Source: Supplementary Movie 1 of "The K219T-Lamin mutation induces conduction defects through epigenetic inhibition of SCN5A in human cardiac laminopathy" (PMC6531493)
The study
The authors made induced pluripotent stem cells (iPSCs) from skin fibroblasts of members of a family with an inherited heart disease. Patients carry one copy of the K219T mutation in LMNA, the gene for the nuclear proteins Lamin A/C; healthy relatives without it are controls. The iPSCs are differentiated into heart muscle cells (cardiomyocytes) and their electrical behaviour is studied.

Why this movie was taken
It is part of the basic description of the differentiated cultures. It shows cells derived from K219T iPSCs; a separate movie shows the control. It is a single transmitted-light view with no fluorescent marker, apparently a recording of the microscope's screen: the toolbar at the bottom and the mouse pointer are not part of the sample. The toolbar reads 20x objective, light 51%, and a file name 'cl33 d7piu 19_0008.tif' (perhaps the clone and day of culture; unsure). No scale bar or clock is shown, and the frame interval is not stated.

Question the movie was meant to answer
What, if any, movement do the mutant cells show in culture, where in the field, and with what timing?

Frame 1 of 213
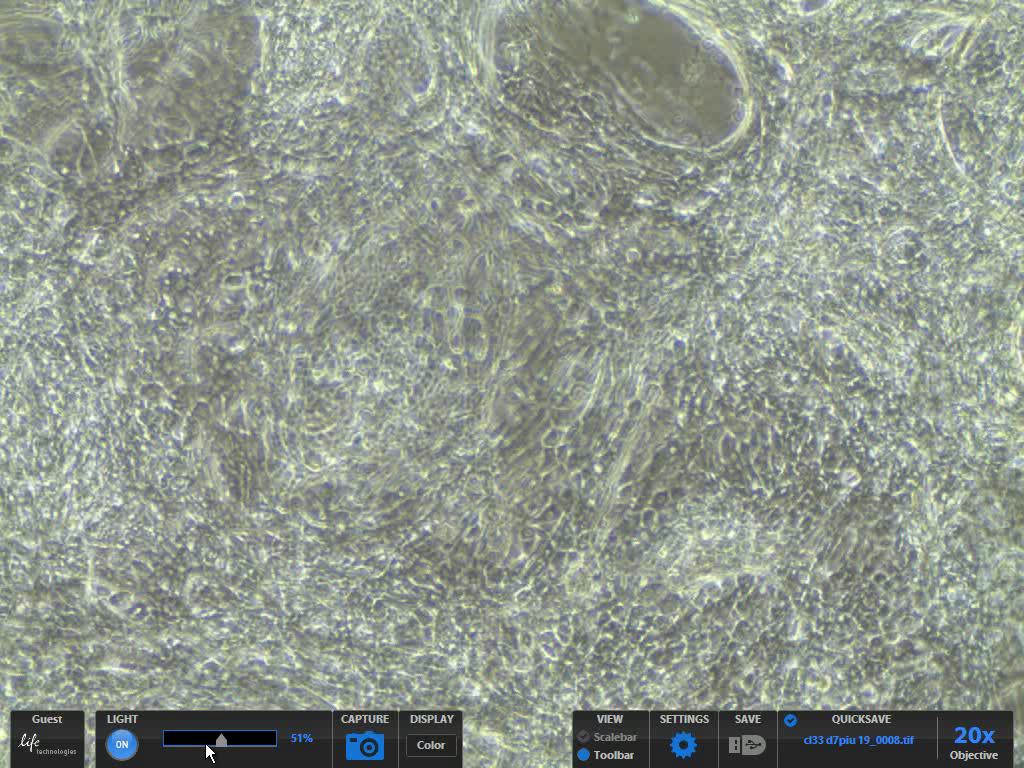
The mutant iPSC derivatives have grown into a crowded, partly layered sheet in which heart muscle cells probably sit among non-muscle cells, as is usual in such differentiations. Compact cobblestone-like patches lie beside streams of elongated, aligned cells, and the sheet bends smoothly around an oval, apparently cell-poor gap, as expected if cells pull on each other along its rim. Without a marker, shape alone cannot say which cells are muscle.

In iPSC cardiomyocytes generally, some cells depolarise spontaneously. Sodium and calcium channels carry the action potential, gap junctions pass it to neighbours, and calcium entry releases stored calcium that makes the sarcomeres shorten; calcium reuptake then lets them relax. Linked cells should therefore twitch together and drag passive neighbours with them.

Lamin A/C forms the meshwork lining the nucleus, which supports it mechanically and helps organise chromatin and gene activity. These cells carry one K219T copy, so the movie asks whether mutant cells still beat, where, and how regularly. It tests contraction directly and electrical activity only by inference.

At this moment the sheet is confluent and looks largely intact, with only scattered rounded, bright cells that may be dying or loosely attached. One frame cannot show whether the muscle is resting or mid-contraction.

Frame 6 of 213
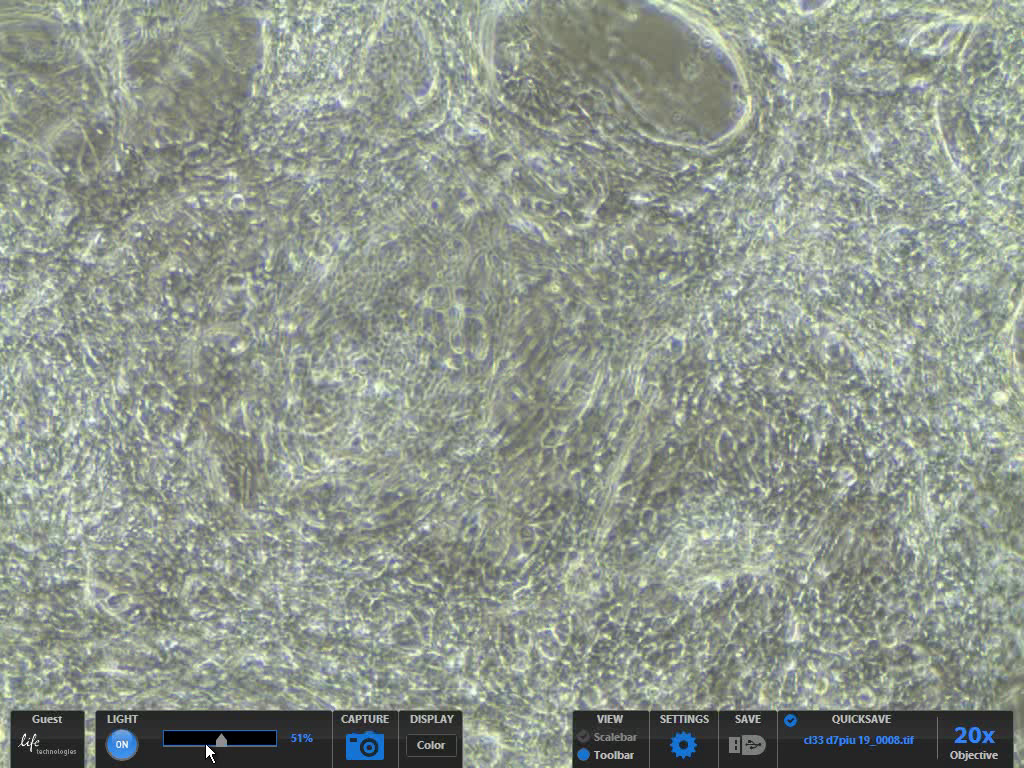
Part of the mutant sheet is now moving slowly, and different regions go different ways, as expected if muscle changes its tension somewhere in the tissue. Beyond the oval gap, the curved cell border, a round bright cell and the rim at the edge of view all slide toward the middle of the field by a small fraction of a cell width. The gap's lower rim is carried along and moves into the opening by a similar amount, while tissue farther from the gap shifts the other way, so the sheet is stretched between them. The opposite edge of the field moves less. Such unequal directions argue against the dish or camera moving, and the shift builds without returning, so it is not flicker.

Sarcomeres may be shortening after calcium release, with cell junctions carrying the pull into neighbouring cells. Some of the moving cells may be passively towed, and the force could come from beyond the view. One slow displacement cannot distinguish the start of a contraction from the relaxation of an earlier one. A return stroke and repetition would be needed to call this beating.

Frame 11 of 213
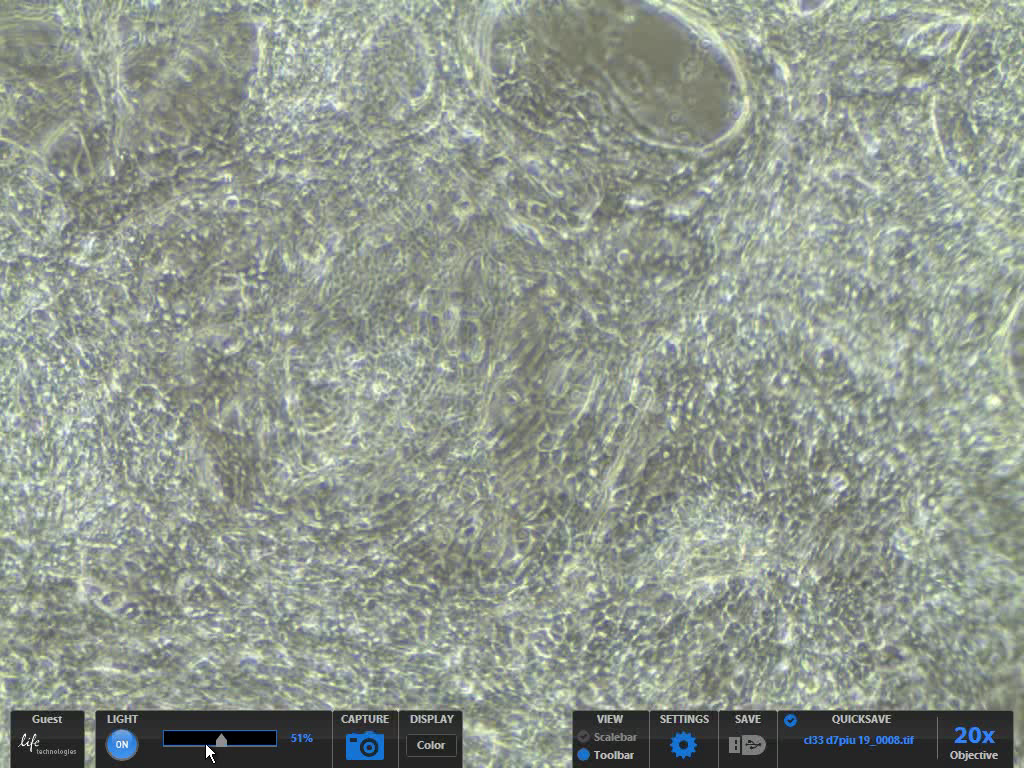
The mutant sheet is pulled in a sudden stroke that sweeps across the whole field. It probably starts at the edge opposite the oval gap's outer side: by frame 8 cells there have already shifted slightly while those beyond the gap have not. By frame 11 nearly all the tissue has jumped the same way. The round bright cells beyond the gap travel farthest, about half a cell width toward the middle of the field and slightly away from the gap. The gap's rim and the tissue on its other side follow by roughly half that distance or less.

Such a fast, large shift fits a triggered twitch, in which action potentials release calcium in coupled cells almost at once and the early side tows the late one. Slow creep or dish drift fits less well, because amounts and onset differ between regions. The apparent pause before the jump is a repeated picture, so the stroke is only known to take three frames or less.

Cells beyond the gap also lose sharpness; motion blur is probable, though thickening tissue leaving focus could add to it.

The tissue has not yet returned. This stroke is much faster than the preceding drift and partly differs from it in direction, so the drift may be a separate phase, and rhythm remains unproven.

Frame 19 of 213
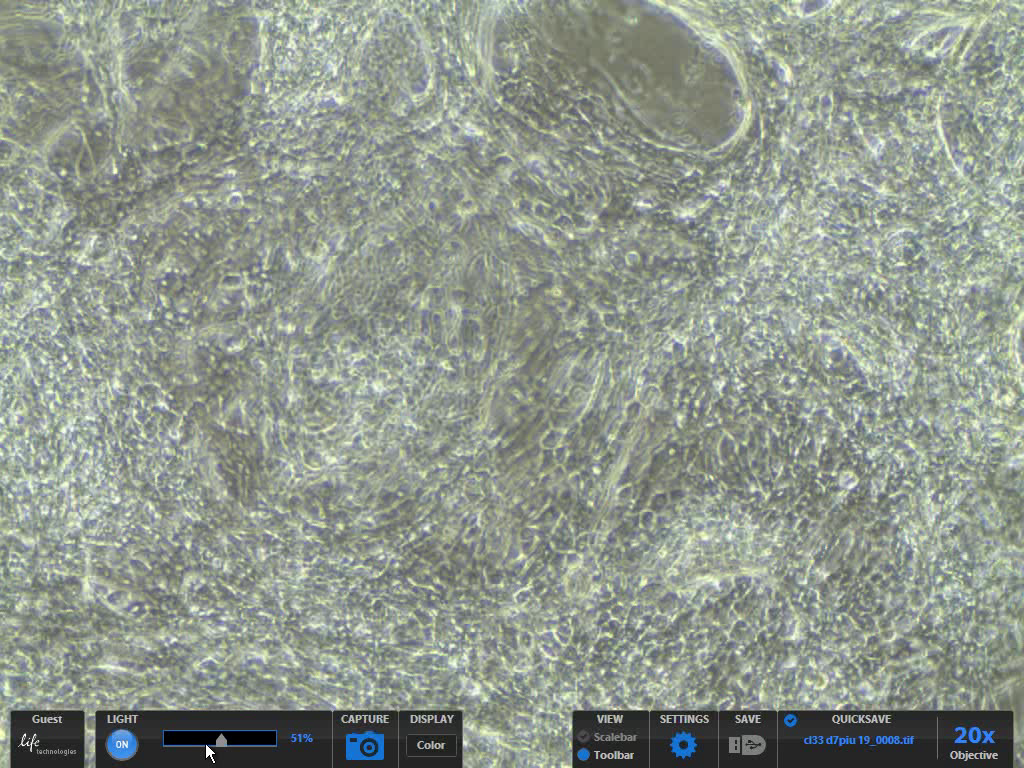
The mutant sheet now makes a quick return stroke. Beyond the oval gap, the round bright cells, the curved cell border and the rim at the edge of view move back outward, away from the middle of the field. The rest of the sheet returns with them over a shorter distance, and the outer cells regain sharp outlines. More than half of the return is done by frame 14, little remains at frame 17, and by frame 19 the tissue is almost still.

A stroke followed by a fast, decelerating return fits a cardiomyocyte twitch. Cytosolic calcium is probably being pumped back into the sarcoplasmic reticulum and out of the cells, so myosin lets go of actin and the stretched sheet recoils. A counter-pull from muscle activated slightly later could also help bring the outer cells back.

The sheet does not simply regain the posture it held just before the stroke. The outer bright cells do return close to their places, but the gap's lower rim and the cells at the opposite edge now sit about a third of a cell width away from theirs, and the gap is slightly wider. Relaxation may therefore be incomplete, or frame 8 was itself not a resting state. One stroke and return strongly suggest beating mutant muscle, but rhythm needs further cycles.

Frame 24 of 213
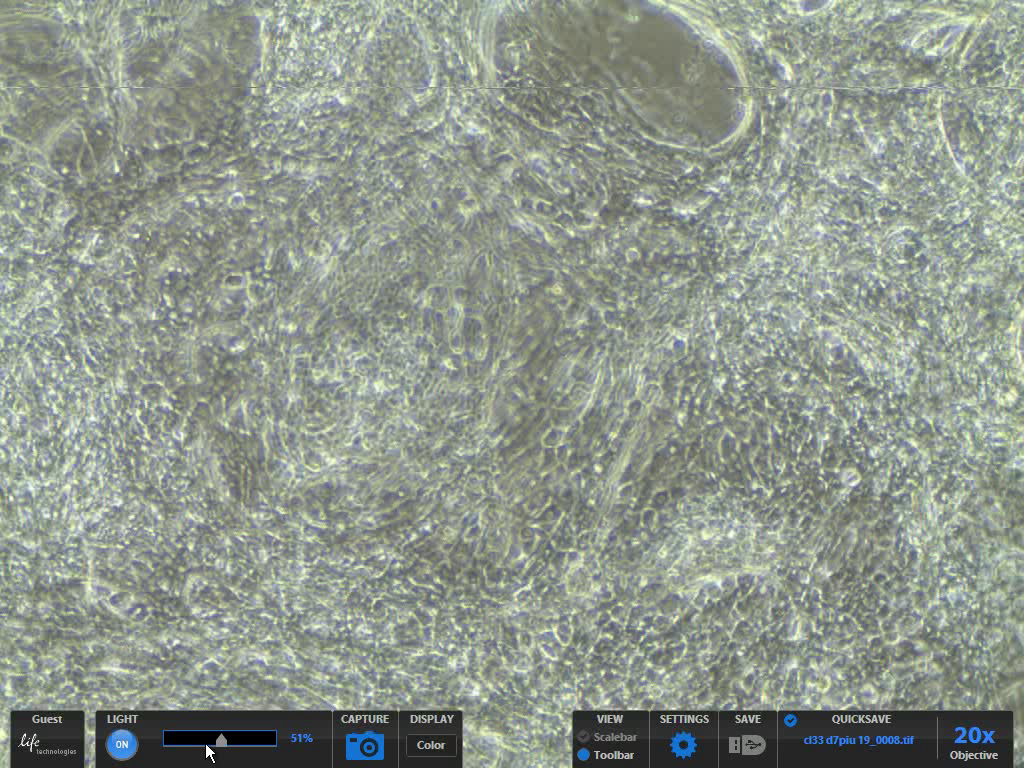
The mutant sheet leaves its brief standstill and begins a second, slower movement. The tissue had almost stopped by frame 19, but by frame 22 the whole sheet has shifted slightly toward the outer edge, and by the current frame the shift has roughly doubled. Cells at the edge of view far from the oval gap move outward, while the gap's lower rim moves into the opening and narrows it a little. Because the motion picks up again after a stop, it is not the fading tail of the fast return.

This gentle stretching of the sheet could be late relaxation, with tension falling gradually as calcium leaves the cytosol. In other iPSC cardiomyocyte sheets, relaxation has separate fast and slow phases (PMC7511828). A slow contraction of muscle elsewhere, perhaps beyond the view, would look similar, and no marker decides between them.

The tissue now matches its posture in frame 1 almost exactly, the gap rim and outer cells included. The first frame therefore probably caught this same phase of an earlier cycle, and the drift that followed it should come next. A capture seam crosses the gap in this frame, but the shift on both sides of it is much larger than any offset. One such match suggests a cycle of about 23 frames without yet proving a rhythm.

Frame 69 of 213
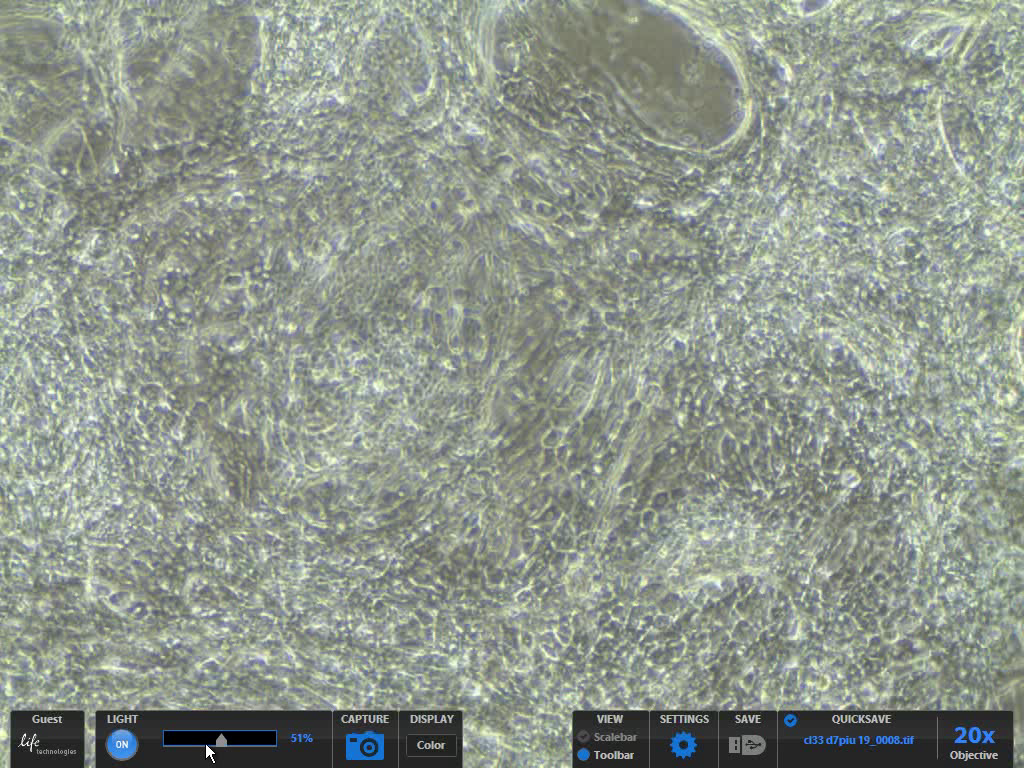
The mutant sheet repeats its contraction twice more, which makes spontaneous beating of cardiomyocytes the best reading. After the slow drift, sharp strokes arrive at frames 34 and 58; with the one at frame 11 they are 23 and 24 frames apart. Each time the curved cell border and round bright cells beyond the oval gap are jerked about half a cell width toward the middle of the field. They return within about six to eight frames, and the sheet is nearly still around frames 40-42 and 63-66. The slow drift then restarts, and frame 69 catches its beginning.

The order also repeats. At frame 32 and again at frames 55-56, cells at the opposite edge of the field have already moved while those beyond the gap have not. Excitation or pull therefore probably crosses the sheet from that side, within about two frames. Frame 60 joins two moments, so its uneven shifts are not a regional event.

Gap, border and cell patches lie within a tenth of a cell width or so of their places at frame 24, which means that the cycle restores the sheet without visible remodelling. Both frames fall in the slow phase rather than at a standstill, so neither shows a plain resting posture. A single repeating pattern also makes a second, independently timed muscle group unnecessary. The rate in seconds is unknown.

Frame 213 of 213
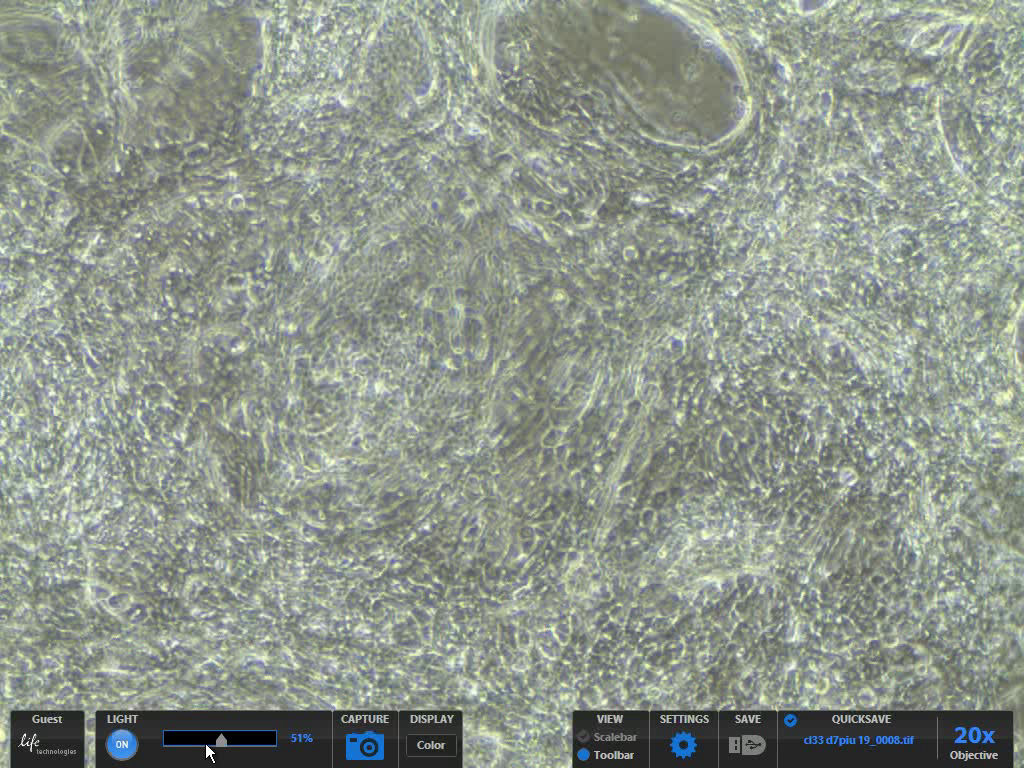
The mutant muscle keeps beating to the end. Six more strokes pull the tissue beyond the oval gap inward, at frames 81, 105, 127, 150, 174 and 198, so each follows the last after 22-24 frames. Their direction stays the same, and the cells return each time. The variation of a frame or two is no larger than the gaps between fresh pictures, so no missed, early or extra beat can be seen.

The final frame comes 15 frames after the last stroke, and the sheet is in the slow phase rather than at rest. The gap's lower rim has moved a little into the opening and tissue at the outer edge has shifted slightly compared with frame 69, which caught the start of that phase. The closest match is frame 71, slightly later in it. The difference from frame 69 is thus one of phase, with no need for creep or failed relaxation.

At equal phases the tissue hardly differs: at the standstill of frame 206 the same cells lie where they lay at frame 19, eight beats earlier. Coupled muscle and its passive neighbours are therefore deformed and restored elastically, without visible tearing, detachment or remodelling. The movie supports sustained, nearly regular contraction of mutant cells. It gives no rate in beats per minute and does not show an electrical defect.

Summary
The mutant sheet beats spontaneously. In iPSC cardiomyocytes generally, self-excited action potentials spread through gap junctions, and calcium release shortens sarcomeres. Probably the same happens here, with junctions towing passive neighbours. Nine sharp strokes appear, at frames 11, 34, 58, 81, 105, 127, 150, 174 and 198, spaced 22-24 frames apart. Each runs through the same sequence. The edge opposite the oval gap's outer side moves first, and about two frames later the tissue beyond the gap is jerked inward by about half a cell width. The sheet then returns within six to eight frames, stands nearly still for a few frames (around 19, 40-42 and 63-66), and drifts slowly for about ten frames, stretching the tissue and narrowing the gap, until the next stroke.

Frames 1, 24, 69 and 213 all fall in the slow drift, so their small differences reflect phase rather than creep or incomplete relaxation. At equal phases, such as frames 19 and 206, the cells lie in the same places, so eight beats left no visible remodelling.

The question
The mutant cultures show repeated, rhythmic contraction across the whole field. Displacement is largest at the outer edge beyond the gap, smaller in the middle and at the gap's rim, but nowhere confined to one patch; compare frames 8, 11 and 19. The rhythm is nearly even, without an obvious missed or extra beat. Fresh pictures arrive only every two or three frames, so smaller variation could be hidden. With no frame interval, I cannot give beats per minute.

The control movie also shows regular contraction, at intervals of 38-42 of its own frames and with a longer still period between beats. The two recordings differ in field and capture timing, and perhaps in age, so this is not evidence that the mutation quickens beating. Without a marker or voltage recording, the movie cannot identify each contracting cell or reveal an electrical defect.

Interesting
First, each cycle has a fast stroke and a later slow movement. The stroke is probably the contraction: it is the faster of the two, starts on one side, and carries the outer cells well past their positions both before and after it, which passive recoil should not do. The slow drift may be late relaxation; other iPSC cardiomyocyte sheets relax in a fast and a slow phase (PMC7511828). A slow contraction of another region remains possible, which would make the standstill the true rest. I am moderately unsure. Simultaneous calcium imaging would decide it.

Second, the opposite edge leads in most beats, including frames 8, 32, 55 and 79. Excitation may enter from there, with its source in or beyond that edge, and the tissue beyond the gap may first be towed and then pull back. I am confident of the order, less so of the cause, since in other sheets the contraction wave can start at several sites although the electrical wave travels one way (PMC7511828). Wide-field voltage mapping plus troponin staining would test it.

Third, the near-even rhythm and repeated order suggest that one dominant pacemaking region captures the tissue, despite the mutation. Regular motion could still hide slowed conduction or abnormal action potentials. Multielectrode or optical mapping, with gene-corrected controls, would test it.

